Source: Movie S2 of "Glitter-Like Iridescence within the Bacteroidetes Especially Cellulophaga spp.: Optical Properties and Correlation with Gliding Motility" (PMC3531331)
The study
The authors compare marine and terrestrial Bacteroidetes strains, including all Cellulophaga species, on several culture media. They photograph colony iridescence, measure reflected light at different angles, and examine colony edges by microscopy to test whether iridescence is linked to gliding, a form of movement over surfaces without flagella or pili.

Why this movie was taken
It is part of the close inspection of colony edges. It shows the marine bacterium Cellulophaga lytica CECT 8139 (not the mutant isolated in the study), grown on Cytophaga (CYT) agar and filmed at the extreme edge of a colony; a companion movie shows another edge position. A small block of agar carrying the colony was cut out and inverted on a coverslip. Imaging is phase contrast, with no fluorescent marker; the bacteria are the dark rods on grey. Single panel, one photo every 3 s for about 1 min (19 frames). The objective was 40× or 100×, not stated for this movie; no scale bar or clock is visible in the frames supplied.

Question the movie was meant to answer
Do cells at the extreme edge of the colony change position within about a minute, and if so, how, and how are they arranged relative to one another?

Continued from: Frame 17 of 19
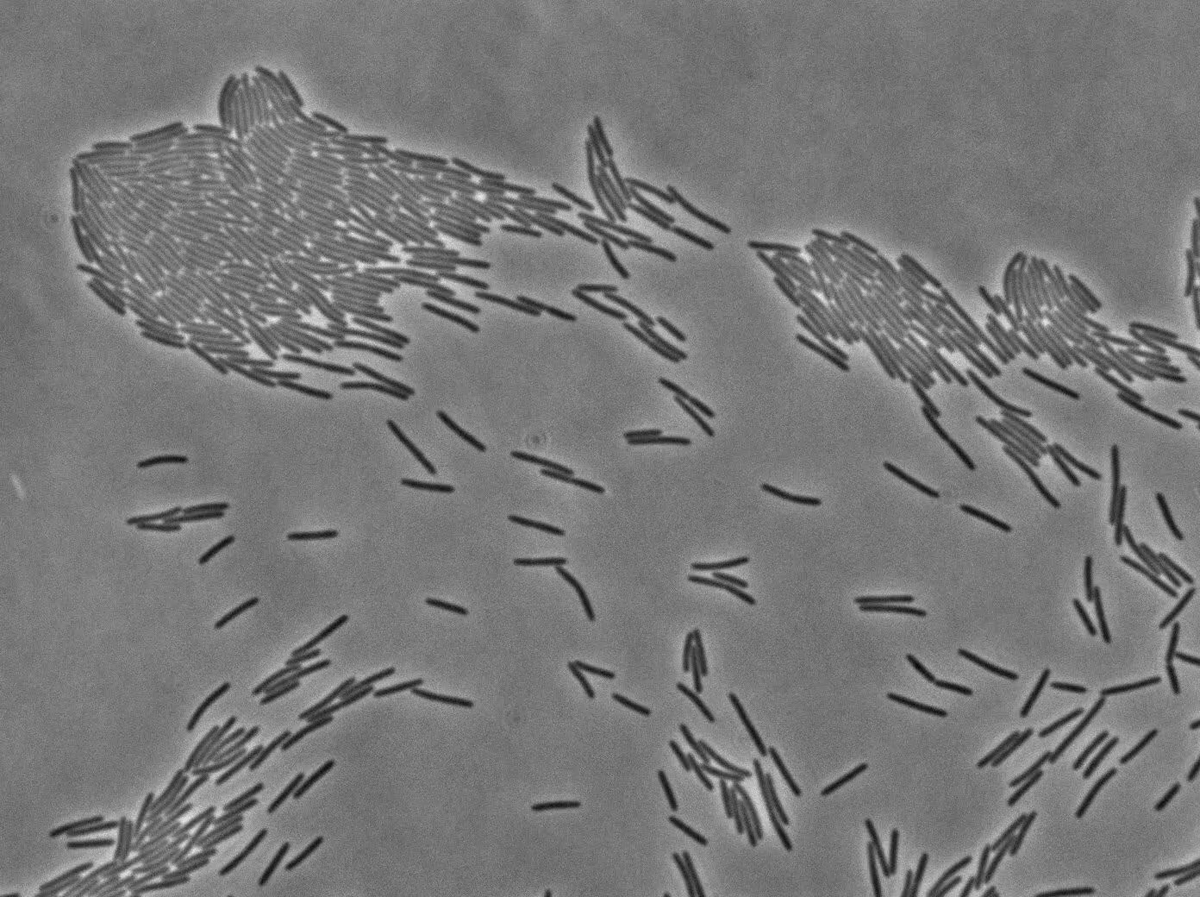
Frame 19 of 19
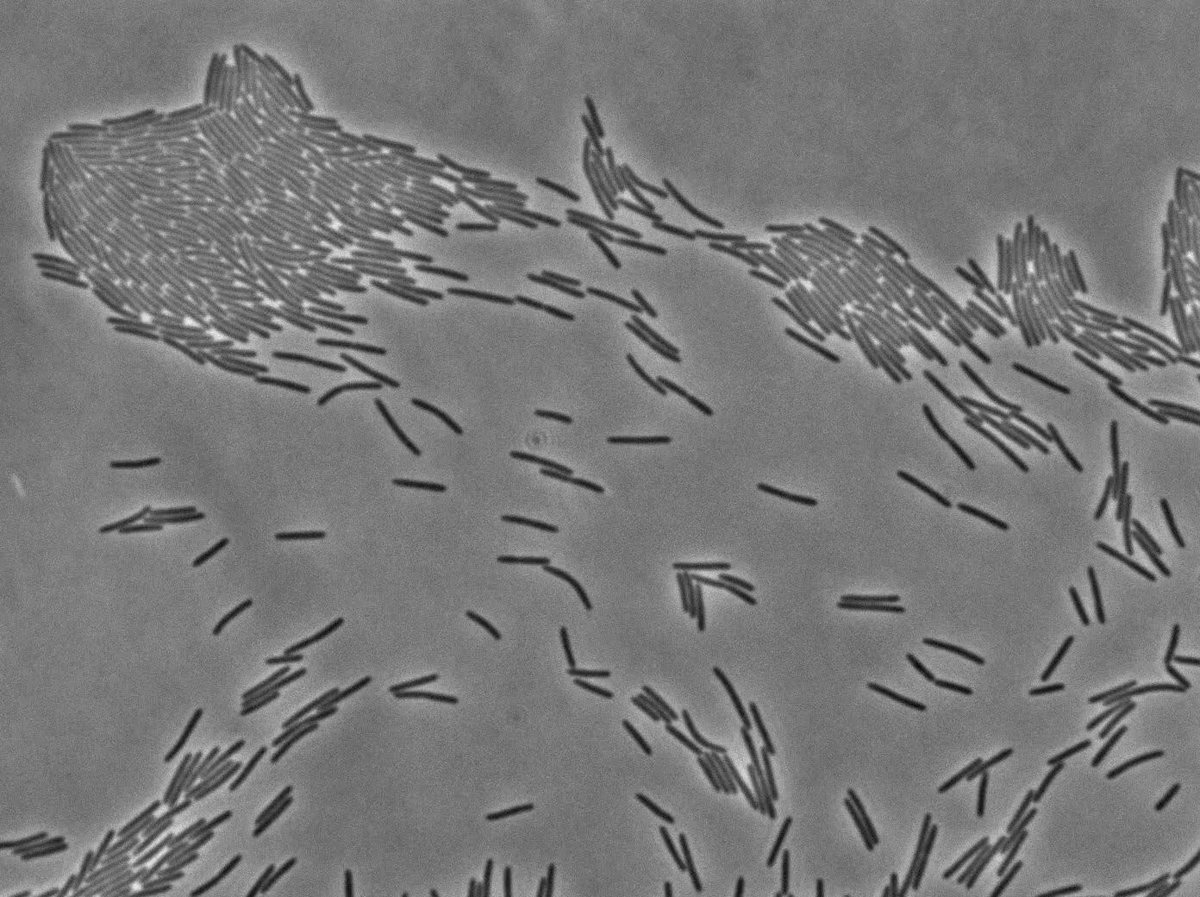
The colony's edge cells end the minute still gliding and still swapping neighbours. The middle raft's pointed front catches the loose rods trailing the large raft, forming a continuous chain, while the far raft's fan pushes outward along its steep rods, which do not realign with the middle raft. The large raft's front gains about half a cell length. Its cells step twice their usual distance into the last photo, so a photo is probably missing again and the pace is unchanged. A small bundle of rods at its lower corner slides ahead of it, probably less restrained at the margin.

A small bundle of parallel rods glides about a cell length into a nearly stationary trio but stays crosswise. A short rod slips off its longer neighbour and covers about one and a half ordinary cell lengths, while another leaves a pair to join a nearby file. One lone rod glides opposite to the rafts.

Edge cells therefore do move within a minute, probably by self-powered gliding. Local alignment persists in the large raft despite constant exchange, but the movie shows neither the motor nor iridescence.

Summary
*Cellulophaga lytica* cells at the colony edge glide without flagella or pili, forming rafts of aligned rods that keep exchanging members. In related *Flavobacterium*, a proton-driven motor carries surface adhesins that grip the substrate (PMC8986121). This species probably moves similarly, but nothing here labels that machinery.

At 0 s, rafts and scattered single cells are already present. By the last frame the large raft's front has advanced nearly four cell lengths while its rear loosens. Its pace is steady: two steps (frames 14–15 and 18–19) are twice as long, as if a photo were missing in each, so the movie probably spans about 60 s. From about 12 s, single rods swing alongside neighbours, pair and separate. Around 18–30 s, a stream peels from a mixed-orientation junction, and the lower raft stretches to a point. Crosswise rods on the large raft's flank build into an outward bulge, clear by 24–30 s and largest at the end. By then, the middle raft has reached the large raft's stragglers. Contact probably aligns stiff, self-propelled cells without binding them permanently.

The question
Edge cells do change position within a minute, both as rafts and singly. Comparing frames 1, 7, 11, 15 and 19 shows rafts advancing several cell lengths while some rods stay fixed, excluding stage drift. Isolated moving rods travel along their own long axes, with sideways displacement only about 5% of the lengthwise one, and some go opposite to the rafts (frames 7–17). Both argue against bulk flow, so self-powered gliding fits best. Rods are mostly side by side within rafts, but orientation differs between rafts, at flank bulges and among loose cells.

The movie answers clearly whether cells move and how they are arranged. It answers how only partly: the motor is unseen, and cells between inverted agar and coverslip may behave differently from those on an open colony. It does not test iridescence.

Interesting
Crosswise rods form outward buds near the large raft's front, near its tail (both from frame 9) and at the far raft's front (frames 15–19). Misaligned patches may seed new spreading fronts. I am confident of the buds, unsure of their fate. Longer movies with orientation maps could test whether they become separate rafts.

Rods at the large raft's front lie along its smooth rim rather than pointing outward (frames 1–19). The edge of a thin fluid film might confine and turn them. The arrangement is clear; the cause is a guess. Varying agar moisture or adding surfactant, while imaging the film edge, would test it.

A bent pair stays put throughout, and another nearly stationary group gains neighbours by frames 15–19. Non-gliding cells could be dividing, stuck or lacking motor activity, and might seed small clusters. Immobility is clear for the bent pair; clustering by capture is tentative. Tracking with viability dyes and labelled motility proteins, plus mixing in non-gliding mutants, could separate these explanations.

